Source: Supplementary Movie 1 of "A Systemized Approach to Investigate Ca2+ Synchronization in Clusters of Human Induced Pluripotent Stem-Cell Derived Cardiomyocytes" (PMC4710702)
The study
The authors turn human induced pluripotent stem cells (reprogrammed from adult skin fibroblasts) into heart muscle cells by growing them as embryoid bodies (EBs), which are cell aggregates. They compare time spent in EBs with time spent on a culture plate after EBs are broken up, and measure calcium signalling over 4 weeks.

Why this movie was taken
It is part of the basic description of intact EBs, before disaggregation. One whole EB is filmed, loaded with the calcium dye fluo4-AM (5 µM; greyscale, brighter when calcium rises). No stimulus is described. Single panel; 1,000 images at 25 frames per second, about 40 s; the printed clock runs from 00:00:00 to 00:00:39. A "2x" label is printed but not explained. The age of this EB and the scale are not given; there is no scale bar.

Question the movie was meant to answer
Does calcium change in an intact EB over the recording, and if so, where and when?

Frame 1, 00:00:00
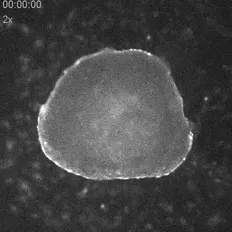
The embryoid body is a compact ball of cells descended from human iPSCs, held together by cell-cell adhesion. In such aggregates generally, only some cells become cardiomyocytes, mixed with other cell types. Where cardiomyocytes mature enough to be excitable, each action potential opens L-type calcium channels, the entering calcium triggers further release from the sarcoplasmic reticulum, and SERCA and the sodium-calcium exchanger then clear it. Gap junctions can pass the excitation between neighbours, so a connected cluster fires together, often paced by its own automatic cells. With no stimulus described, the recording asks whether this EB generates calcium changes by itself, and whether they stay local or spread through the whole aggregate.

At the start the EB is intact, with a smooth, continuous margin and a few small bulges, and its cells have taken up fluo-4. The outermost cells give the strongest signal, probably because AM dye reaches and loads surface cells best; the mild central glow probably reflects thicker tissue. Neither can be read as higher calcium, since fluo-4 intensity also depends on dye load and depth. No sharply bounded region of the interior stands out as active, but one frame cannot distinguish rest from a phase of a transient, so this serves only as the reference.

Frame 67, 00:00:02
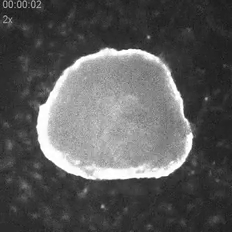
The EB has fired a spontaneous calcium transient that engages cells around its whole periphery, so the opening frame was the resting phase. Cells on the upper-left shoulder of the margin rise first, at about 0.9 s, and stay alone for a few tenths of a second. A small bulge at the top joins at about 1.2 s, and at 1.3–1.4 s the entire rim and interior brighten within about 0.1 s. The medium stays dark, arguing against a lamp change. One early site followed by rapid recruitment suggests an automatic focus whose action potential spreads through gap junctions, with calcium release in each cell. In stem-cell cardiomyocyte sheets, excitation travels roughly 10–35 mm per second when young (PMC9583221, PMC5339708), so a small aggregate would be crossed in tens of milliseconds; the 0.4 s wait is therefore probably a delay in leaving the small starting group, not travel time.

Recovery is slower: about 0.8 s after the peak the interior has only partly dimmed and the rim is thinning, patchily along its lower edge, consistent with SERCA and sodium-calcium exchange clearing calcium. The rim's signal is saturated, hiding its peak, and some interior rise may be scattered light. The outline barely moves, so contraction is not evident.

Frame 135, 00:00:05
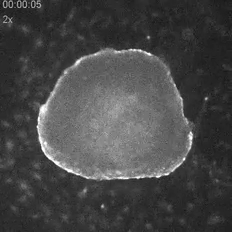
The EB is relaxing from its first transient: cells around the periphery and in the interior return calcium towards rest together, with no second firing in this interval. The fall is steepest until about 4 s, then flattens, as expected when SERCA and sodium-calcium exchange slow as free calcium drops. Recovery takes seconds, against roughly half a second for the rise. Slow clearance is common in immature iPSC-derived cardiomyocytes with limited SERCA activity, and dye buffering can prolong it further. The stated 1,000 images at 25 per second match the printed clock, so these durations are probably real whatever "2x" means.

No recovery front crosses the EB, so each cell probably clears its own calcium after near-synchronous activation. The left and lower rim stays bright longest, but it was also the most saturated, so heavier dye load could explain this as well as slower clearance. As saturation lifts, fine bright grains, perhaps individual cells, emerge along the lower rim. The central glow persists through the decline, supporting its earlier reading as thickness rather than activity.

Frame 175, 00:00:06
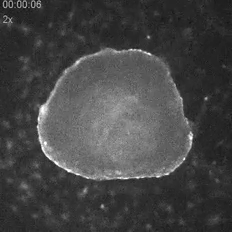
The EB is in the quiet interval between firings. Its cells finish the slow tail of calcium clearance, and none starts a new transient. The rim dims only slightly, most noticeably along the left and lower margins, while the interior barely changes, so most of the calcium load has probably already been removed. With about six seconds on the clock since the shoulder first fired, this EB's spontaneous rhythm is slow.

Quiet calcium need not mean electrical silence: in automatic cardiomyocytes, the pacemaker current and sodium-calcium exchange can depolarize the membrane towards threshold, which fluo-4 does not report directly. The upper-left shoulder, where the first transient began, shows no early local rise.

One small bright spot at the lower-left margin stands out more as its neighbours fade. It is probably a heavily loaded or calcium-overloaded cell rather than a pacemaker: its surroundings rose with the rest of the rim in the first beat, not before it, and the spot itself is saturated even at rest, so any pulse of its own would be hidden.

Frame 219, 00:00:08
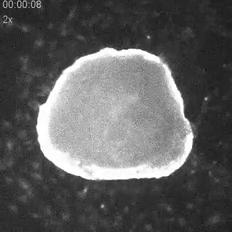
The EB fires a second spontaneous calcium transient, and it starts at the same place, 6.4 seconds after the first. Cells on the upper-left shoulder brighten at about 7.3 s while the rest of the margin is at rest. The top bulge follows at about 7.5 s, and from 7.7 s the whole periphery brightens within about 0.1 s. The same three-step order as in the first beat strengthens the case for a stable pacemaker focus, or a fixed breakthrough point from deeper automatic cells, driving the EB through gap junctions. The shoulder's lead of roughly 0.4 s suggests that its few cells take time to charge their many coupled neighbours to threshold, the source–sink problem known from the sinoatrial node (PMC4244803). The lower-left bright spot shows no such lead, so it is unlikely to be the pacemaker.

The rim and interior keep brightening for about half a second after the periphery is recruited, probably as each cell's calcium release continues and dye binding catches up. Clearance has now begun: the interior dims slightly and small gaps reopen in the lower rim, where cells may recover sooner or carry less dye. The return of a similarly extensive response suggests that excitability and releasable calcium had largely recovered, although rim saturation prevents comparing amplitudes.

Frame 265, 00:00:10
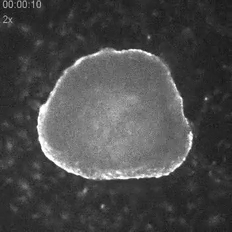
The EB is relaxing from its second transient, with calcium falling across the rim and interior together and no new firing. Most of the fall comes within the first second or so and then slows, as in the first recovery, so clearance by SERCA and sodium-calcium exchange seems to repeat from beat to beat. The upper and right rim thins early, the lower rim breaks into bright grains, and the left and lower-left rim stays bright longest. The same regional order after both beats points to a fixed property of those cells, either slower clearance or heavier dye load, rather than chance variation.

The interior next to the rim dims more than the centre, so the central glow stands out again. The centre therefore adds a largely steady signal, probably from tissue thickness, although a less excitable core is possible. Some of the larger change near the rim may be light scattered from the saturated margin.

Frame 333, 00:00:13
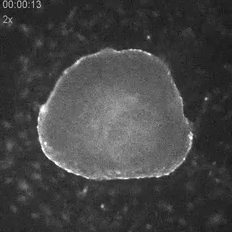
The EB is finishing its second recovery and settling into the quiet interval before its next beat. Calcium keeps falling along the left and lower rim, where most remained to be cleared, while the upper rim changes less and the central glow hardly at all. The decline is gradual, with no recovery front and no new firing, so SERCA and sodium-calcium exchange are probably working through the slow tail in each cell, as after the first beat.

The same lower-left bright spot re-emerges as its neighbours dim, and a bulge on the left margin also stays bright. Neither brightens on its own between beats, so both probably reflect heavy dye load or persistently high calcium rather than independent beating, although both are close to saturation even at rest and small pulses would not show.

The upper-left shoulder shows no early rise. About six seconds on the clock have passed since it last fired, close to the first interval of 6.4. If a stable pacemaker sets the rhythm, its cells should now be nearing threshold, and the next beat will test that.

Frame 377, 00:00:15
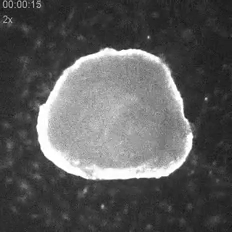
The EB fires its third spontaneous calcium transient, 6.2 seconds after the second, passing the test set in the previous note. Cells on the upper-left shoulder brighten first, at about 13.4 s, while the rest of the rim is at rest; the top bulge follows about 0.2 s later, and at about 13.8 s the whole periphery brightens together. Three beats with one origin, one order of recruitment and similar intervals fit a stable pacemaker focus driving coupled cells, and make random firing from scattered sites unlikely. Automatic cells deeper inside that break through at the shoulder remain possible.

Once recruited, the cells go on raising calcium for roughly half a second, with the interior brightest near 14.3 s. It then dims, and small gaps reopen along the lower rim, as in the second beat, so clearance is overtaking release. The right rim stays thinner than the left, which could mean fewer active cells, less dye or a smaller calcium rise there. The lower-left bright spot again shows no lead, so it follows the beat at most.

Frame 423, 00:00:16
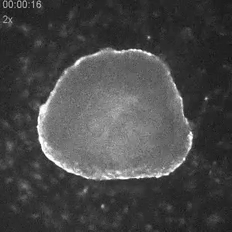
The EB is clearing calcium from its third transient, and no cell group fires again. Interior and rim fall together, fastest over about the first second and then more slowly, as SERCA and sodium-calcium exchange probably lose drive when free calcium drops. The unsaturated interior is the fairer guide to this time course, although it includes some light scattered from the rim.

The regional order holds for a third beat: the upper and right rim thin first, the lower rim breaks into grains, and the left and lower-left rim and the left bulge stay bright longest. The cells therefore repeat both their activation and their recovery patterns, with no early after-release or beat-to-beat alternation evident. Heavier dye load and slower clearance remain unseparated.

The outline still hardly moves despite these large transients, so any shortening is too small to see here, perhaps because contractile machinery is immature or non-muscle tissue restrains it.

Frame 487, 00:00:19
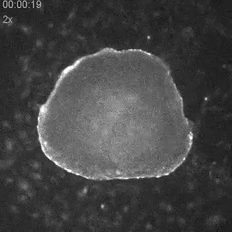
The EB completes its third recovery and then begins a fourth spontaneous beat, caught while calcium is high at only one site. Over the first two seconds or so, cells along the left and lower rim slowly clear their remaining calcium. Then, from about 19.2 s, cells on the upper-left shoulder brighten while almost all of the rim stays at rest; the top bulge is only just starting to follow. The start comes 5.7 seconds after the last, against 6.4 and 6.2 before, so the rhythm is regular but quickening.

The interior just beneath the shoulder has not visibly brightened, which favours a focus at or near the surface, although deep cells are poorly loaded and hard to see. The left bulge and lower-left spot show no early rise. The shoulder's calcium climbs within about 0.2 s and then holds, so its cells have probably already fired, and its head start may reflect a delay before this small group supplies enough gap-junction current to excite its neighbours. Local sarcoplasmic reticulum calcium release helping to trigger the pacemaker's action potential is another possibility. Fluo-4 alone cannot separate these. Spread to the rest of the EB is not yet visible for this beat.

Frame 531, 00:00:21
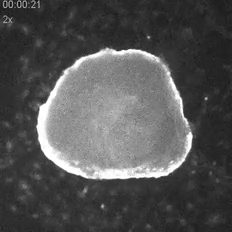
The shoulder's local rise becomes a full beat. Within about 0.3 s of the last view, calcium has risen around the whole rim and in the interior. Each of the four early shoulder rises seen so far has been followed by a response of the entire EB. This favours a dependable link, probably gap-junction current from the small starting group bringing its neighbours to threshold each time, although shared drive from hidden deeper cells could look the same.

Cells keep gaining calcium until just after 20 s. Clearance then overtakes release: the interior dims steadily over the next second, and bright grains separate by gaps along the lower rim. The left and lower-left rim again stay brightest, while the upper-right rim thins early although the shoulder fired before it. Recovery therefore does not simply follow activation order, so local clearance, dye load or tissue thickness must shape it. The shoulder no longer stands out from its neighbours, suggesting that its distinction is timing rather than an unusually prolonged calcium rise.

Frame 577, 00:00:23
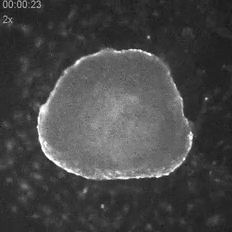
The EB is clearing calcium from its fourth beat, and no cell group fires again. Signal falls around the rim and in the outer interior together, fastest over the first second and then more slowly. SERCA and sodium-calcium exchange probably drive this fall, as after each earlier beat.

The broad bright band along the left and lower-left margin narrows from its inner side while the EB's outline stays put. This could mean that cells just beneath the surface drop out of view before the most heavily loaded outer cells. It could equally be glare shrinking as saturation lifts, so it is not evidence of a recovery wave. As the band thins, separate grains emerge along the lower-left rim, probably individual cells or small groups with unequal dye load or residual calcium. The left bulge again stays bright.

The upper-left shoulder shows no early rise, as expected nearly four seconds after it last fired, in a cycle that has shortened to 5.7 seconds. If the pacemaker holds this pace, the next beat should start there near 25 s.

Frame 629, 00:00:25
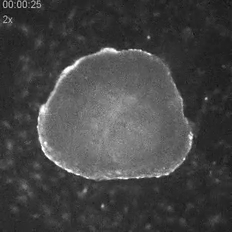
The EB starts its fifth spontaneous beat in the predicted region, 5.6 seconds after the fourth, so each interval so far has been shorter than the one before. For most of this interval its cells only finish a slow, shallow calcium decline. Then calcium rises on the upper-left shoulder at about 24.8 s, and about 0.2 s later in the small bulge at the top, while the rest of the rim and the interior stay near rest. Spread to the whole EB is not yet visible.

The rim between the two patches has hardly changed, yet the bulge is already bright. The shoulder therefore probably excites the bulge by a route not seen here, such as deeper or poorly loaded cells, or a hidden source reaches both with a delay. The order rules out the bulge as leader.

The top bulge was dim at rest, so its brightening reflects a real calcium rise rather than heavy dye load alone. The left bulge, persistently bright, shows no early rise, which weakens any pacemaker role for it.

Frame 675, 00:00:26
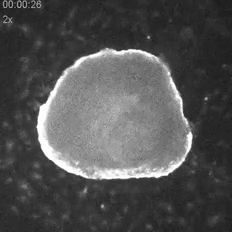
The fifth beat spreads from the early upper-left group to the whole EB: about 0.4 s after the shoulder fired, calcium rises around the rest of the rim and through the interior within about 0.1 s. It climbs until about 25.7 s, then clearance overtakes release. The interior dims steadily, and grains and gaps reopen along the lower rim. All five beats have now started in the same region and recruited the whole EB, so conduction has not visibly failed.

The early cells also recover early. The top bulge, bright before the rest fired, is now dimmer than it was then, while the left and lower rim remain strongly bright. The shoulder patch has likewise faded into a thin rim. This group's transient may be briefer, perhaps from shorter action potentials or faster calcium removal, although its head start and lighter dye load or thinner tissue could contribute.

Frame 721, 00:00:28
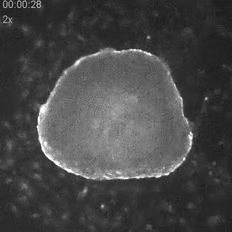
The EB is clearing calcium from its fifth beat, and no cell group fires again. The interior dims steadily until about 28 s and then more slowly, while the left and lower rim go on fading more gradually. This repeats the fast-then-slow recovery of earlier beats, probably as SERCA and sodium-calcium exchange lose drive when free calcium falls. With five similar recoveries, there is no obvious sign that calcium is accumulating from beat to beat.

The top bulge, which fired early, returns to its dim resting level within this interval, while a small patch on the upper-left shoulder stays slightly brighter than the rim beside it. The early group is therefore not uniform at rest, and the case for a briefer transient rests mainly on the bulge. The patch fades with its neighbours, so its remaining signal probably reflects dye load or residual calcium rather than a new rise. With intervals that have shortened from 6.4 to 5.6 seconds, the next beat should begin on the shoulder near 30 s.

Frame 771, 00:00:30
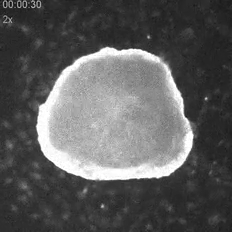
The EB fires its sixth spontaneous beat, again from the upper-left shoulder. Until just after 30 s its cells are quiet, with only a slight further dimming at the left and lower rim. The shoulder brightens at about 30.2 s, the top bulge follows about 0.2 s later, and at about 30.6 s calcium rises around the whole rim and through the interior. The bulge again lights up before the rest but after the shoulder, supporting one repeatable starting point with a fixed order of recruitment.

This beat follows the fifth by 5.4 seconds, continuing the run of ever shorter intervals, so the pacemaker is quickening rather than varying at random. Perhaps its membrane reaches threshold sooner with each cycle. No gradual calcium rise precedes the shoulder's jump, so any pacemaker calcium release before firing is too small or local to detect here.

The interior brightens more on the left than the upper right, matching the thicker bright rim there. This could reflect more active cells, or scattered light.

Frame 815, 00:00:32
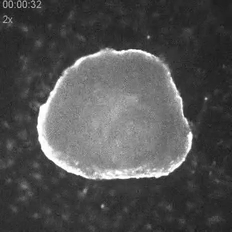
The EB carries its sixth beat past its peak and into clearance. Cells go on gaining calcium for about 0.3 s after the whole rim is recruited, with the left interior brightening until it nearly matches the centre. The balance then tips: the interior dims steadily over the next second and a half, probably as SERCA and sodium-calcium exchange outpace release. Although this beat came slightly early, the response is again extensive and decays in a similar way, so the shorter rest left no obvious deficit in releasable calcium. Rim saturation would hide a small one.

Within the early group, the top bulge has already faded to grey while the shoulder patch remains bright, as after the fifth beat. This repeat strengthens the idea that the two differ in calcium removal or dye load, and that early firing alone does not set how long signal persists. The central streaks hold their pattern through the rise and fall, as expected of fixed tissue structure rather than a travelling calcium wave.

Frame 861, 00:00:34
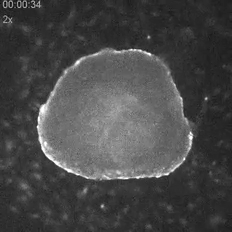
The EB is finishing recovery from its sixth beat, and no group of cells fires again. Calcium falls fastest early in this interval: the interior between the left rim and the centre dims until about 33.5 s, then nearly levels off, while cells along the left and lower-left rim go on fading more slowly. The slightly early beat therefore did not visibly disturb clearance, probably still carried by SERCA and sodium-calcium exchange, and no secondary release interrupts the decline.

As the left rim loses its saturation, the lower-left bright spot reappears in the same place and the left bulge stays bright. Their return after successive beats fits lasting differences in dye load or resting calcium better than occasional independent firing.

The top bulge is back to grey, and the shoulder patch stays slightly brighter but shows no new rise. With intervals of about five to six seconds, the pacemaker should next fire near 35–36 s, which will test whether the rhythm is quickening.

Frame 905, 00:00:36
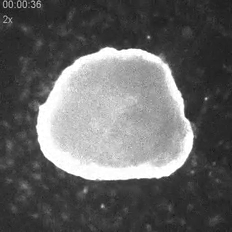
The EB fires its seventh spontaneous beat, about 5.1 seconds after the sixth, within the forecast window. Every interval so far has been shorter than the one before, from 6.4 to 5.1 seconds, so the quickening is a steady trend. Perhaps pacemaker cells depolarize to threshold sooner each time; warming or light exposure during imaging could contribute.

Until about 35.3 s the cells only finish a shallow decline. Calcium then rises on the upper-left shoulder while the top bulge is still grey and the rest is at rest. The bulge follows about 0.2 s later, and the whole rim at about 35.7 s. This is the same order as in earlier beats, so the shoulder leads, though a hidden source reaching the shoulder first remains possible.

Calcium goes on climbing for nearly half a second after the rim is recruited, with the left interior rising to nearly match the centre. The lower-left spot and left bulge again do not lead. Clearance has not visibly begun.

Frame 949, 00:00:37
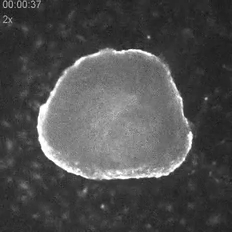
The EB has passed the peak of its seventh beat, and its cells are clearing calcium with no secondary release. The interior begins dimming almost at once and falls steadily for over a second, easing slightly towards 38 s, probably as SERCA and sodium-calcium exchange lose drive. Clearance has kept pace with the faster rhythm: in the unsaturated interior, calcium spends about 1.3 s above half of its peak rise, against 1.4 s in the first beat, and the shortening has been gradual. Either the whole EB is speeding up, as warming would do, or transients shorten because the cycle does.

The interior near the left rim falls further than the centre, so the central streaks stand out again. A sunken pool of cells firing separately is not needed to explain them. Grains open along the lower rim from about 37 s, while the left rim and left bulge stay bright.

The top bulge has again faded to grey while the shoulder keeps a brighter patch, a third repeat of that difference. At the present pace of about five seconds, the next beat would fall just after 40 s, probably beyond the recording.

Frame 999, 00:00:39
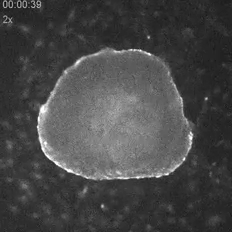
The EB ends the recording in recovery from its seventh beat, with no new firing. Cells in the outer interior lose calcium until about 39 s, then nearly level off, while the left and lower rim keep fading more slowly. This matches earlier recoveries and probably reflects SERCA and sodium-calcium exchange losing drive as free calcium falls. The lower-left bright spot and left bulge stand out again with no independent firing, and the upper-left shoulder shows no early rise. At about 4.6 s after the shoulder last fired, that silence is expected even at the last interval of 5.1 s, so it cannot show whether the rhythm is still quickening.

Across the movie, this intact EB produced seven spontaneous transients, each starting on the upper-left shoulder, recruiting the top bulge, and then engaging the whole periphery and interior. A stable pacemaker focus coupled to the rest by gap junctions is the simplest explanation, though neither was tested directly. Dim or poorly loaded deep cells leave full participation of the core unproven.

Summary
This intact EB behaves as one spontaneously active, coupled tissue. It fired seven calcium transients without a described stimulus. Every beat followed the same three steps. Cells on the upper-left shoulder rose first, at about 0.9, 7.3, 13.4, 19.2, 24.8, 30.2 and 35.3 s. The small top bulge followed 0.2–0.3 s later, and the rest of the rim and the interior rose together, within about 0.1 s, roughly 0.4 s after the shoulder. An automatic focus exciting its neighbours through gap junctions is the simplest explanation; in each cell, L-type entry and sarcoplasmic reticulum release probably supply the calcium. Recovery took seconds, fast and then slow, probably through SERCA and sodium-calcium exchange, with the left and lower rim staying bright longest. Between beats the interior returned almost to its starting level, and the rim ended only slightly higher as cycles shortened, so calcium did not obviously accumulate. Every interval was shorter than the last, from 6.4 to 5.1 s (mean 5.7 s, about 0.17–0.18 Hz).

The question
Yes, calcium changes: the movie answers "whether" and "when" clearly and "where" partly. Seven separate rises occur at the times above, each followed by return towards rest, and no shoulder rise fails to spread. The start is at the upper-left margin in every beat, the top bulge is second, and the interior beneath the shoulder stays at rest until the whole EB responds. The final spread is too fast at this frame rate to map its direction. Rim saturation hides peak amplitude, scattered light may inflate the interior rise, and poorly loaded deep cells leave core participation unproven. The stated frame rate agrees with the printed clock, so the intervals are probably true times despite the "2x" label.

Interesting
1. The pacemaker quickened steadily over six intervals, and the interior transient shortened with it: time above half of the peak rise fell from about 1.44 to 1.32 s. Warming could speed both depolarization and clearance; dye or light exposure, or recovery from handling, could also act, and transients may shorten simply because cycles do. I am confident of the trend in this movie, but not of its cause. Longer recordings with controlled temperature and varied light dose, pacing at a fixed rate, then If or sodium-calcium exchange block, would test it.

2. The shoulder waits about 0.4 s before the rest follows, then everything fires almost at once. Conduction in stem-cell cardiomyocyte sheets, about 10–35 mm per second when young (PMC9583221, PMC5339708), would cross a small EB in tens of milliseconds, so the wait is probably a local exit delay: few source cells charging a large sink, as discussed for the sinoatrial node (PMC4244803). The rim between shoulder and bulge stays at rest after the bulge fires, so a hidden path or deeper source is possible. The order is firm, the mechanism a guess. Voltage imaging, a gap-junction blocker, ablation of the shoulder and HCN4 staining would help.

3. Activation and recovery have separate, repeatable maps. The top bulge fires early and fades earliest, while the left rim fires with the rest but recovers last. Pacemaker-like cells may have briefer transients, but dye load and saturation could mimic this. Unsaturated ratiometric calcium imaging would test it.

4. Large transients barely move the outline or the interior texture. Contractile machinery may be immature, non-muscle tissue may restrain shortening, or dye may buffer calcium. My confidence is low on cause, since small or out-of-plane motion could be missed. Brightfield motion tracking with and without dye, plus sarcomere staining, would test this.

